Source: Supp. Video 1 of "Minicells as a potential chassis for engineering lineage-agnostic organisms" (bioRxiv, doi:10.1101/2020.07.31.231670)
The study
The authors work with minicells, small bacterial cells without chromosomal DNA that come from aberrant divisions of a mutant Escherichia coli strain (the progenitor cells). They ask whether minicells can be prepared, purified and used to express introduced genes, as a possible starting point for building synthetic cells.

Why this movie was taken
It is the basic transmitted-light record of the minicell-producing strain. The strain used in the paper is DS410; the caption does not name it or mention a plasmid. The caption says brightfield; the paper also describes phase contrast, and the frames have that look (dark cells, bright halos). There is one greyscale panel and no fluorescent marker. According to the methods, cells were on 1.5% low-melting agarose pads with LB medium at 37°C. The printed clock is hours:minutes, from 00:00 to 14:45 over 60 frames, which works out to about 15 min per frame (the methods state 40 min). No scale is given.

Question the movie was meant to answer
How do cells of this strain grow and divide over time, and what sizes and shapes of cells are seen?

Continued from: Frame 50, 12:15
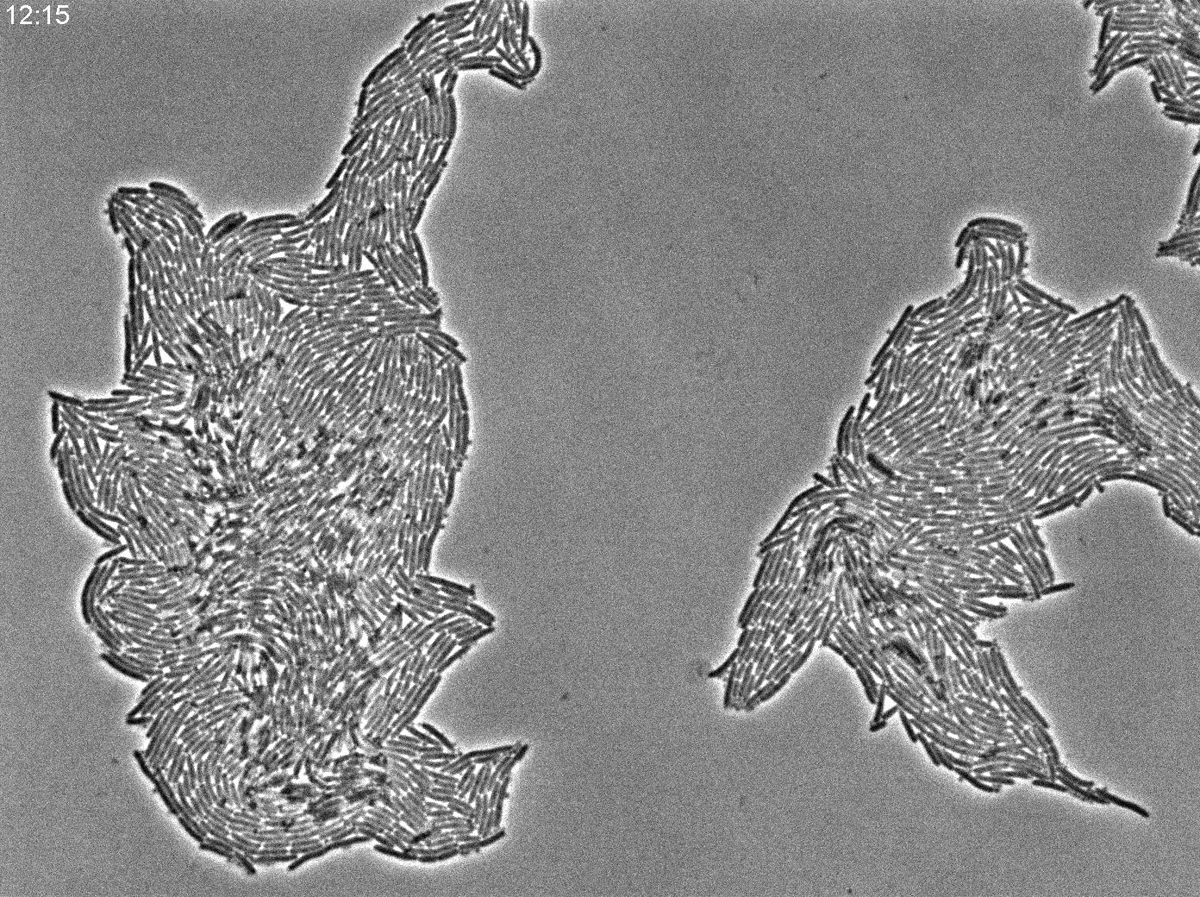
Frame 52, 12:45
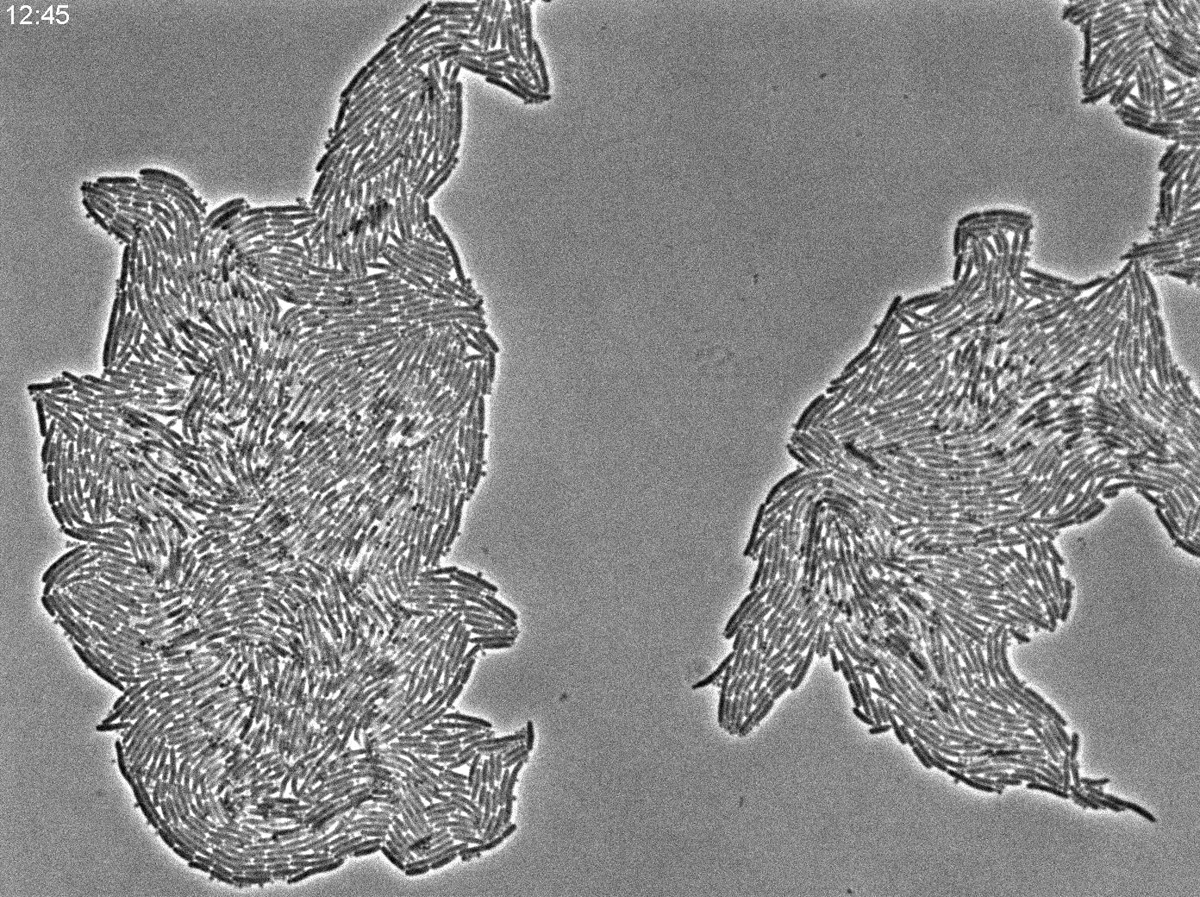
The joined colonies keep expanding as a broad sheet, with an ordered first layer now in clear view. The remaining mottle in the large bundle, including dark patches near the lower end, thins by 12:30, leaving long parallel rods that flow smoothly through the core and persist at 12:45. Their sharpness close to the rim's suggests the first layer is in focus, so the second layer has probably not vanished but lies out of focus, seen only as scattered smudges; whether its rods have settled flat cannot be told.

The bundle widens by about 10 to 20% in 30 minutes but lengthens by only a few percent, so growth pressure still goes mainly sideways. The right-flank point blunts as its edge rods fold over, while the joined sheet's upper-left corner is pushed into a beak.

Upward escape strengthens at the uppermost colony's base, where a dark patch already small at 12:15 enlarges through 12:45. A further colony, probably growing in from outside the field, reaches the right colony's sharp upper corner. Minicell-like bodies on the bundle's flank stay tiny.

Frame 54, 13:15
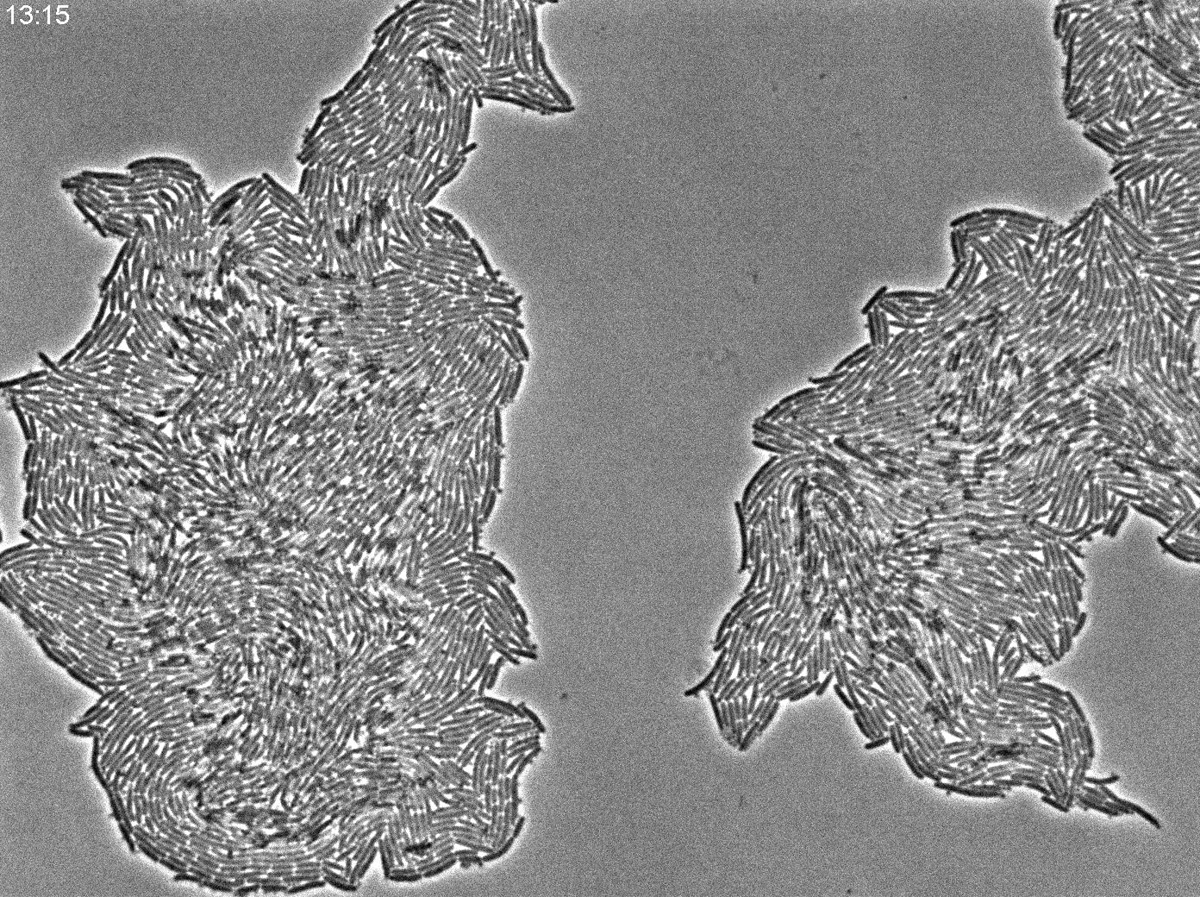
The large bundle's interior is crowding upward again, or its upper rods are becoming visible again. The smooth parallel flow loses order through 13:00, and by 13:15 dark short rods cluster at the whorl's centre, beside the left lobe and along the lower bend. The rim stays equally sharp, so this is less easily blamed on focus than the earlier changes. Rods are probably tilting or overlapping at these sites, perhaps in more than two layers, which a single focal plane cannot prove.

The bundle widens by roughly 10 to 15%, while its lower border reaches the edge of the field, so its length can no longer be followed. The width gain alone is less than the quarter gain in area that a 90-minute doubling predicts. Upward growth and growth out of view could hide the difference, but slower growth is also possible.

Growing margins meanwhile close gaps. The outside colony's point contact with the right colony becomes a broad seam, and the right colony's lower lobe meets the V colony's lower arm. That arm bulges behind a thin tail of rods whose tip hardly moves, suggesting buckling rather than pushing the tail ahead. Minicells remain indistinguishable inside.

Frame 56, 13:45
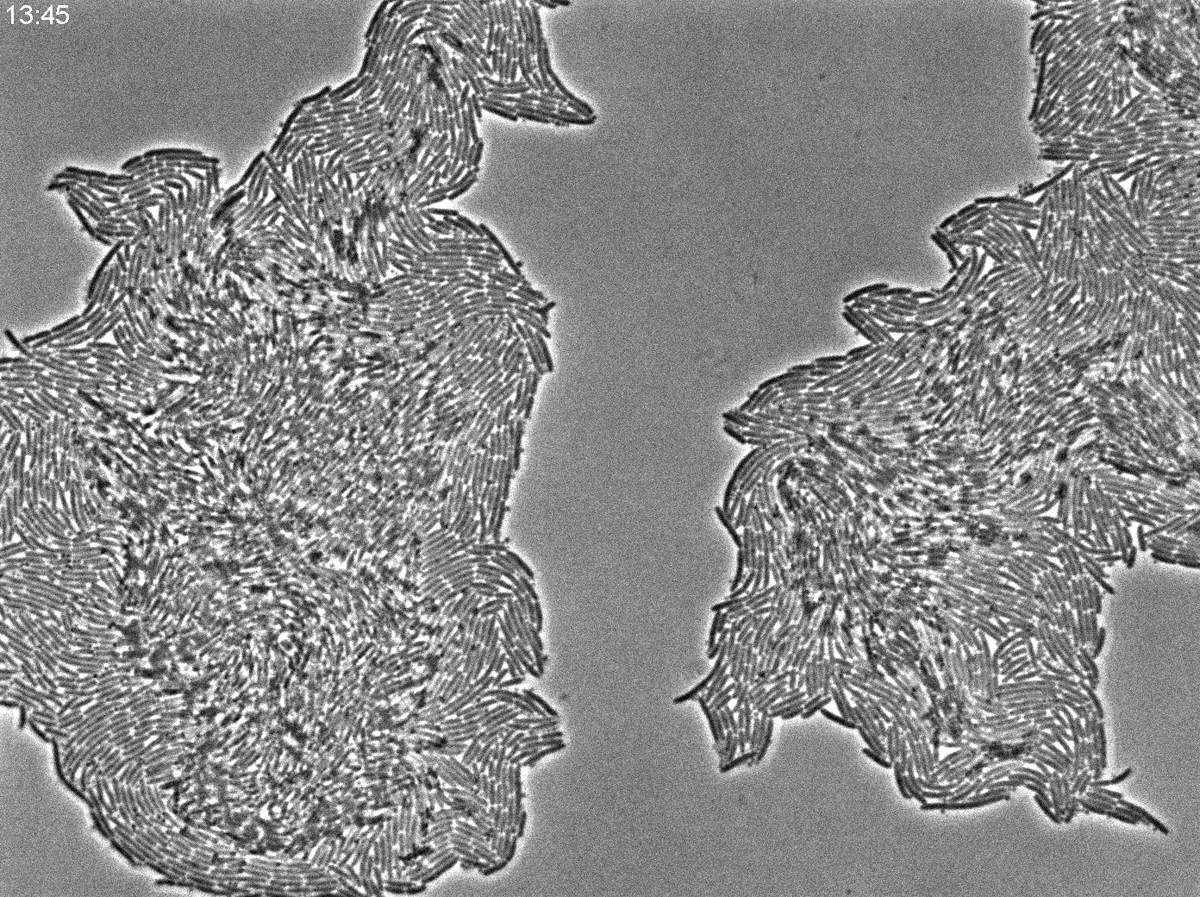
The large bundle is now a multilayered core inside a flat, growing rim. By 13:30 the scattered overlaps of 13:15 join into a broad mottle reaching the lower bend, and by 13:45 it ends abruptly against the left lobes, whose rods remain long, parallel and crisp. That contrast within one image argues against defocus. Rim rods probably relieve pressure by pushing outward, while enclosed core rods tilt or climb over one another. This supports upward growth hiding part of the area increase at 13:15, though slower growth remains possible. A third layer is plausible but still unproven.

The rim keeps advancing: the right flank moves out by about three rod widths, and the left lobes push out of view, so full width can no longer be measured. Clefts in the bundle's lower border and between the right and V-shaped colonies largely close. The V junction's overlap also spreads, and a dark streak lengthens through the uppermost colony. Tiny bodies persist at several margins, but minicells cannot be distinguished in the core.

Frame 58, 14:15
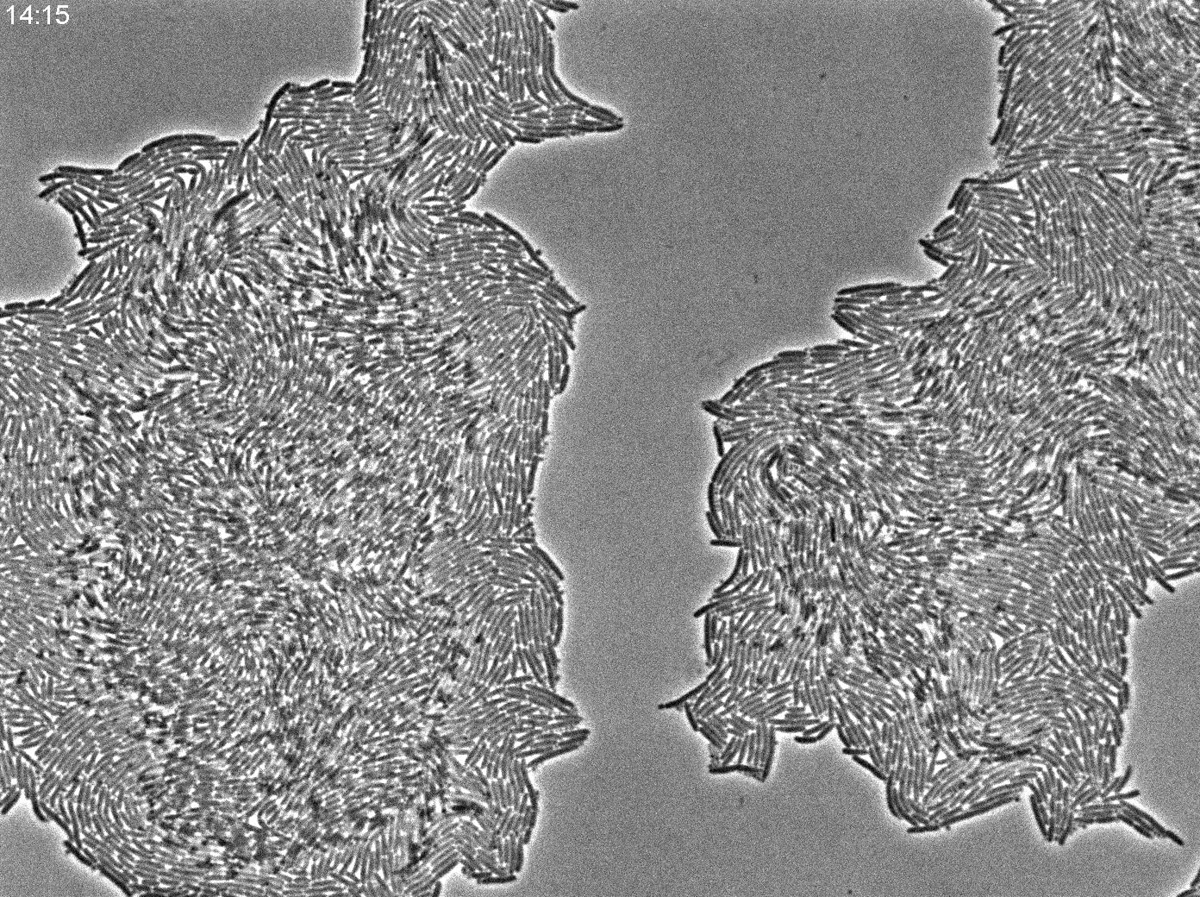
The rim and the multilayered core are now expanding together, so the bundle's upper rods are probably carried outward and also spreading over the flat rim. Its right flank advances by three to four rod widths in 30 minutes, at least as fast as before, which argues against a marked slowdown from nutrient depletion. Meanwhile dark overlaps shift into the left lobes that were still crisp at 13:45, so that boundary was temporary. Inside the core, and more clearly in the right and V-shaped colonies, dark patches give way to finer, partly aligned rods. Upper rods may be flattening, but margins sharpen slightly too, so a small focus shift toward the first layer could do the same; no pale remnants suggest lysis.

Both fronts narrow the bare strip between bundle and V colony by roughly a fifth to a third, without contact. Growth fills the cleft beside the left beak and the notch where the right colony's lower lobe meets the V arm. The V colony's thin tail now moves outward with its arm, so buckling no longer absorbs all the push. Minicell-like bodies still dot the flanks.

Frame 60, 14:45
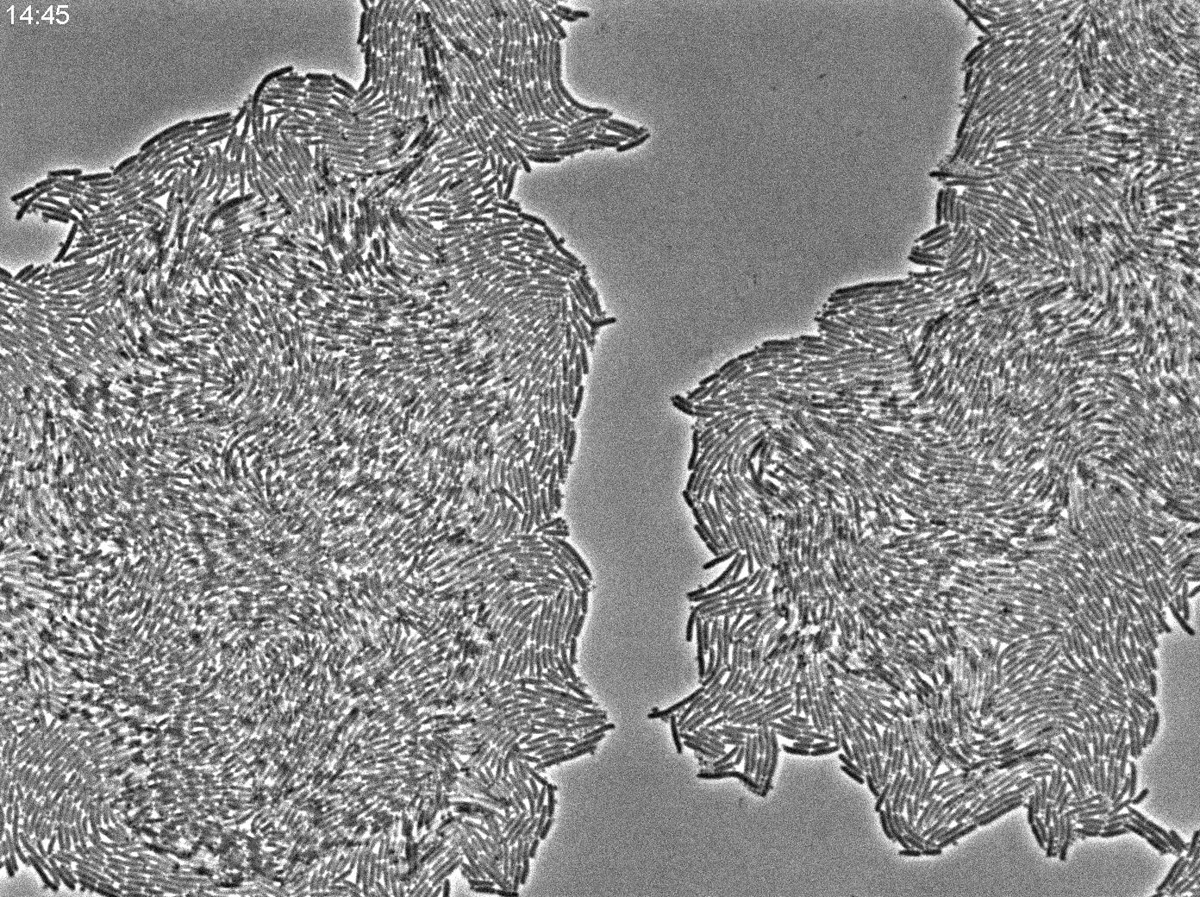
The progenitors are still growing when the record ends, so neither nutrients nor crowding has visibly stopped them. The bundle's right flank advances by about four rod widths and the facing V-colony front by nearly three, both slightly faster than in the previous half hour. The bare strip narrows by about a third at mid-height and nearly halves between the closest tips, without contact. The V colony's thin tail reaches cells entering from outside the field.

The margins still relieve pressure by rotating rods: clefts above the bundle's shoulder and along its lower left border fill, while rods on the V colony's flank splay, opening small gaps. The bundle's overlapping rods reach farther into the left lobes, but its right rim stays flatter, so upper rods probably move with the advancing rim.

Overall, few founders have produced unequal but mostly rod-shaped progeny. Minicell-sized bodies still dot the flanks, but without a DNA marker their yield cannot be counted here.

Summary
Founder rods elongate, divide at uneven positions and expand into layered sheets. In minicell strains such as DS410, probably used here, the Min system is known to no longer keep FtsZ rings away from the poles, so a division can pinch off a small chromosome-free cell. About eight short rods start the record. Growth begins slowly, without a full standstill, and speeds up over two hours; tiny knobs pinch at poles from 00:45 and are soon pushed aside as the rods grow past them. By 04:00, chains contain unequal cells, and from 02:00 to 06:00 most lineages double roughly every 85 to 105 minutes. Sister rods then slide or buckle past one another, building microcolonies. Small overlaps appear from about 08:00 and persist; a lasting second layer is clear in the large bundle by 10:30 and runs along its axis by 11:30, when upper and first-layer rods are visibly at different focal heights. From 09:30 founder lineages merge. Around 12:15–12:45 focus returns to the first layer, so the upper layer cannot be followed, but a thick mottled core inside a crisp rim is clear by 13:45. At 14:45 margins still advance, without visible lysis or arrest, and a narrowing bare strip separates two broad sheets.

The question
The movie answers this partly. Growth and division are clear: slow initial elongation (00:00–02:00), then uneven internal divisions (03:00–06:00) and sustained colony growth to the end. Most progeny are rods. At 04:00 the longest cell in one chain is about three times its short neighbour, and the very long middle cell at 06:00 gives way to shorter rods by 07:30. Tiny bodies, about one rod width across, form at poles (00:45–02:30), often at both ends of a cell, and stay small along flanks; they are good minicell candidates. Their sideways displacement suggests the polar septa close, but absence of DNA, absolute sizes and minicell yield are not resolved, and after about 10:30 overlap hides small cells inside the colonies.

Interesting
1. Doubling near 90 minutes is slow for *E. coli* in LB at 37°C. The 40-minute interval in the methods matches the clock of the paper's fluorescence movie, so the 15-minute clock here is probably right. A plasmid-bearing colony in that movie roughly doubles in area every 65 to 70 minutes, so strain alone may not explain the slowness; pad or temperature could contribute. In another minicell mutant, *ΔminC*, growth was also slower than in wild type (PMC6147132). Logging pad temperature and imaging a Min-positive parent alongside would separate these.

2. Rods first escape upward persistently along a seam between differently aligned groups (10:00–11:30). In other *E. coli* colonies the second layer starts near the centre, where compression is greatest (PMC4208374); misalignment may add to this. Confidence that layers form is fairly high, because upper and rim rods come into focus separately, but focus drift makes the rate of spread uncertain. Confocal stacks of fluorescent cells on pads of different stiffness would test it.

3. Minicell-like bodies are seen mostly at margins here. Overlap and low contrast probably hide interior ones rather than growth sorting them outward, because in the paper's sfGFP movie small bright round bodies lie deep inside colonies as well as at edges. Those bright bodies are not proven DNA-free. A DNA stain plus a cytoplasmic reporter would identify and track them.

